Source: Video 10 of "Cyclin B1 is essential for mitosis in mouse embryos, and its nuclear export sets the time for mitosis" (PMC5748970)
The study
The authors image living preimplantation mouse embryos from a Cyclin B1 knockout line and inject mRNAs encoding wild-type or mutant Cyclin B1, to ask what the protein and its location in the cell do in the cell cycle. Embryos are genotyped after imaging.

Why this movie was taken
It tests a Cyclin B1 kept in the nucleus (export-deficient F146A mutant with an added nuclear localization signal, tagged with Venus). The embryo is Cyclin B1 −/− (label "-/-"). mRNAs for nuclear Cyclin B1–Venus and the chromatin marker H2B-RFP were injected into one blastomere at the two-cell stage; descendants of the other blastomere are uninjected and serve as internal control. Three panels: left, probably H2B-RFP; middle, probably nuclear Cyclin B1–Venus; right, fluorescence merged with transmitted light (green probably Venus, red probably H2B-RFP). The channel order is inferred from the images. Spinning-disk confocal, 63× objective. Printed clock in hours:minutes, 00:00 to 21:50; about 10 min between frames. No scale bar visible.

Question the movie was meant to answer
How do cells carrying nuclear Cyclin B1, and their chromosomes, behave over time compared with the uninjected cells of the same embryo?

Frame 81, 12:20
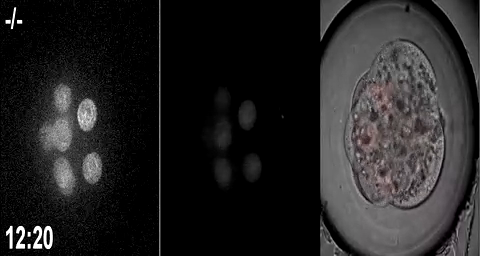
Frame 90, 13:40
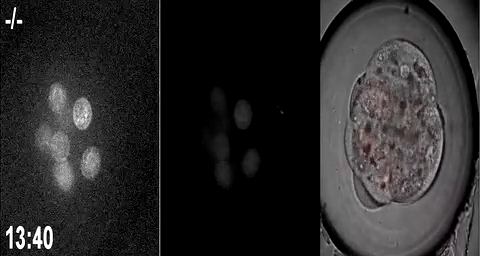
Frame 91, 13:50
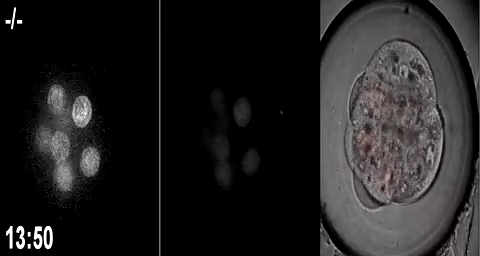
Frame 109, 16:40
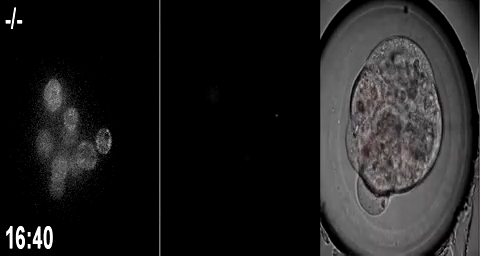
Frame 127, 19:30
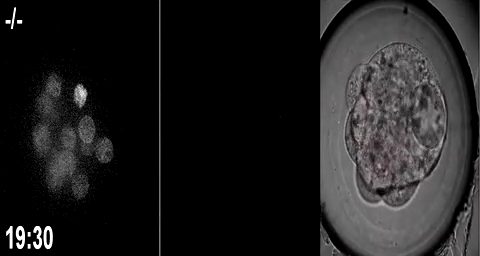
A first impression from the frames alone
Second mitoses proceed with little or no visible Cyclin B1-Venus and no pre-mitotic rise. Seen: Venus refills daughter nuclei only partly, plateaus around 09:00 and then declines, yet cells condense and segregate chromosomes from about 14:20 onward. The straggler loses its last visible Venus by about 18:40 and is in anaphase about 30 min later, similar to first-round timing when Venus was bright. Established: Cyclin B1 normally rises toward mitosis and activates CDK1. Inference: either the threshold is very low when the cyclin is held in the nucleus, or Cyclin B2/A2 or residual maternal Cyclin B1 carries these divisions. If uninjected cells of the same embryo are really arrested, trace mutant is the more likely explanation.

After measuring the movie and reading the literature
Cells divide again with much less cyclin B1
In a mouse embryo lacking its own Cyclin B1, cells given a nuclear version divide a second time with a much dimmer signal, but in three of the six cells followed the protein is plainly still there, and the paper itself reports that a small amount is enough.

Embryos without Cyclin B1 stop at four cells. Here half of one such embryo received mRNA for nuclear Cyclin B1-Venus and that half divides twice. The first reader saw second divisions while the Venus panel looked nearly black, and asked whether another cyclin takes over.

What the movie cannot test comes first. There is no calibration of Venus against the mitotic threshold in this embryo, no kinase sensor, and no removal of other cyclins. The cause is inferred.

What is seen: of six nuclei followed into second mitosis, three (A, B, C) carry plain nuclear Venus until chromosomes condense, once brightness is raised. The straggler E carries a faint signal that vanishes in the same frame its chromatin condenses, so that is envelope breakdown rather than earlier loss. Two, D and F, read zero at entry. D divides; F only condenses in the last frame. These two favour the reader.

In five of five measurable nuclei Venus refills, plateaus and falls 28-60% without a sustained rise. Part of that fall may be optical. H2B falls 9-21% in the same nuclei and correlates with Venus in all five, and the panel is black-clipped to exactly zero, which magnifies a shared dimming. Late, Venus reads zero whenever H2B drops to about 90 in D and E.

Fig. 5A shows that the floor hides signal. It prints this movie with nuclear Venus at 13:20 and 14:50, signal at the straggler's chromosomes at 19:00, and a spot at F's position at 19:00 where the movie reads zero. No printed frame falls near D's entry, so D stays open.

The paper measures a low threshold, about a tenth of the sampled range, and argues against Cyclin B2 and A2 with double knockouts and Wee1 or phosphatase inhibition. Knockout cells with H2B-RFP only stay at four nuclei in the one embryo of V2. Both wild-type rescue movies dim as development continues, with nuclear Venus still visible at late entries in V8, so dimming is not special to the nuclear mutant.

I commit to a small remaining pool of injected cyclin above a low threshold, about 82% overall. That is the reader's own favoured alternative and the paper's stated conclusion. Human-cell papers allow B2 or raised cyclin A to substitute, but one of them notes embryos depend more on cyclin B. Left over is an unplotted falling time course in one embryo, possibly optical. Low interest.

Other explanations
1. Display, depth or bleaching artefact explains the whole fall (a flat or hidden rise is possible): about 35% as an account of the DECLINE, and compatible with the main explanation. For: Venus-H2B correlation in all five nuclei (r 0.53-0.97), black clipping. Against: Venus falls 3 times more than H2B in A and C, which clipping could itself produce.
2. Cyclin B2 carries the divisions: about 3%. Against: B1/B2 double knockouts arrest at the same stage (n = 15), and B1-null cells have B2 yet arrest. For: in human cells either B cyclin suffices.
3. Cyclin A2: about 3%. Against: B1-null embryos fail to enter even with Wee1 or PP2A inhibited in most cases (12 of 13; 80% of 15). For: raised cyclin A restores mitosis in HeLa.
4. Residual maternal Cyclin B1: about 5%. One or two extra blastomere divisions occur in 6% and 2% of knockouts; a whole injected half dividing twice is not explained.
5. Untagged or immature-fluorophore injected cyclin makes Venus an under-estimate: about 7%, untested.

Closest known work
Nearest: PMC5748970 (source, opened): same movie and the low-threshold conclusion. Left as new: only the per-nucleus plateau-then-fall in 5 of 5 measurable nuclei of one embryo, with a cause that may be optical.
PMC3851588 (opened, keyword passages): HeLa, relatively low exogenous B cyclin rescues G2 arrest; substrates needing only 3-5% of prophase Cyclin B1 discussed. Differs: B1 and B2 interchangeable.
PMC7265243 (opened, keyword passages): RPE-1 degrons, cells lacking cyclin B can start mitosis, B1 or B2 suffices; says embryonic cycles rely more on cyclin B, citing the source.
PMC11980681 (opened, keyword passages): HeLa, cyclin A drives residual mitotic activity, and raised cyclin A restores mitosis without B cyclins.

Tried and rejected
'No visible Venus' at gain 6 and 12: rejected for A, B, C; stands on the display for D and F. Straggler losing Venus well before mitosis: rejected, loss coincides with condensation. Pre-mitotic rise: none sustained. My own earlier statement that H2B held steady in A-C while Venus fell: withdrawn after a check (H2B falls 9-18%, r 0.53-0.89). Tracks of B, E and F before about f52-60 merged and were not used. Absolute round-one to round-two ratio abandoned (saturation, clipping). V8/V9 per-mitosis scoring not possible for V9 (diffuse Venus, faint PCNA).

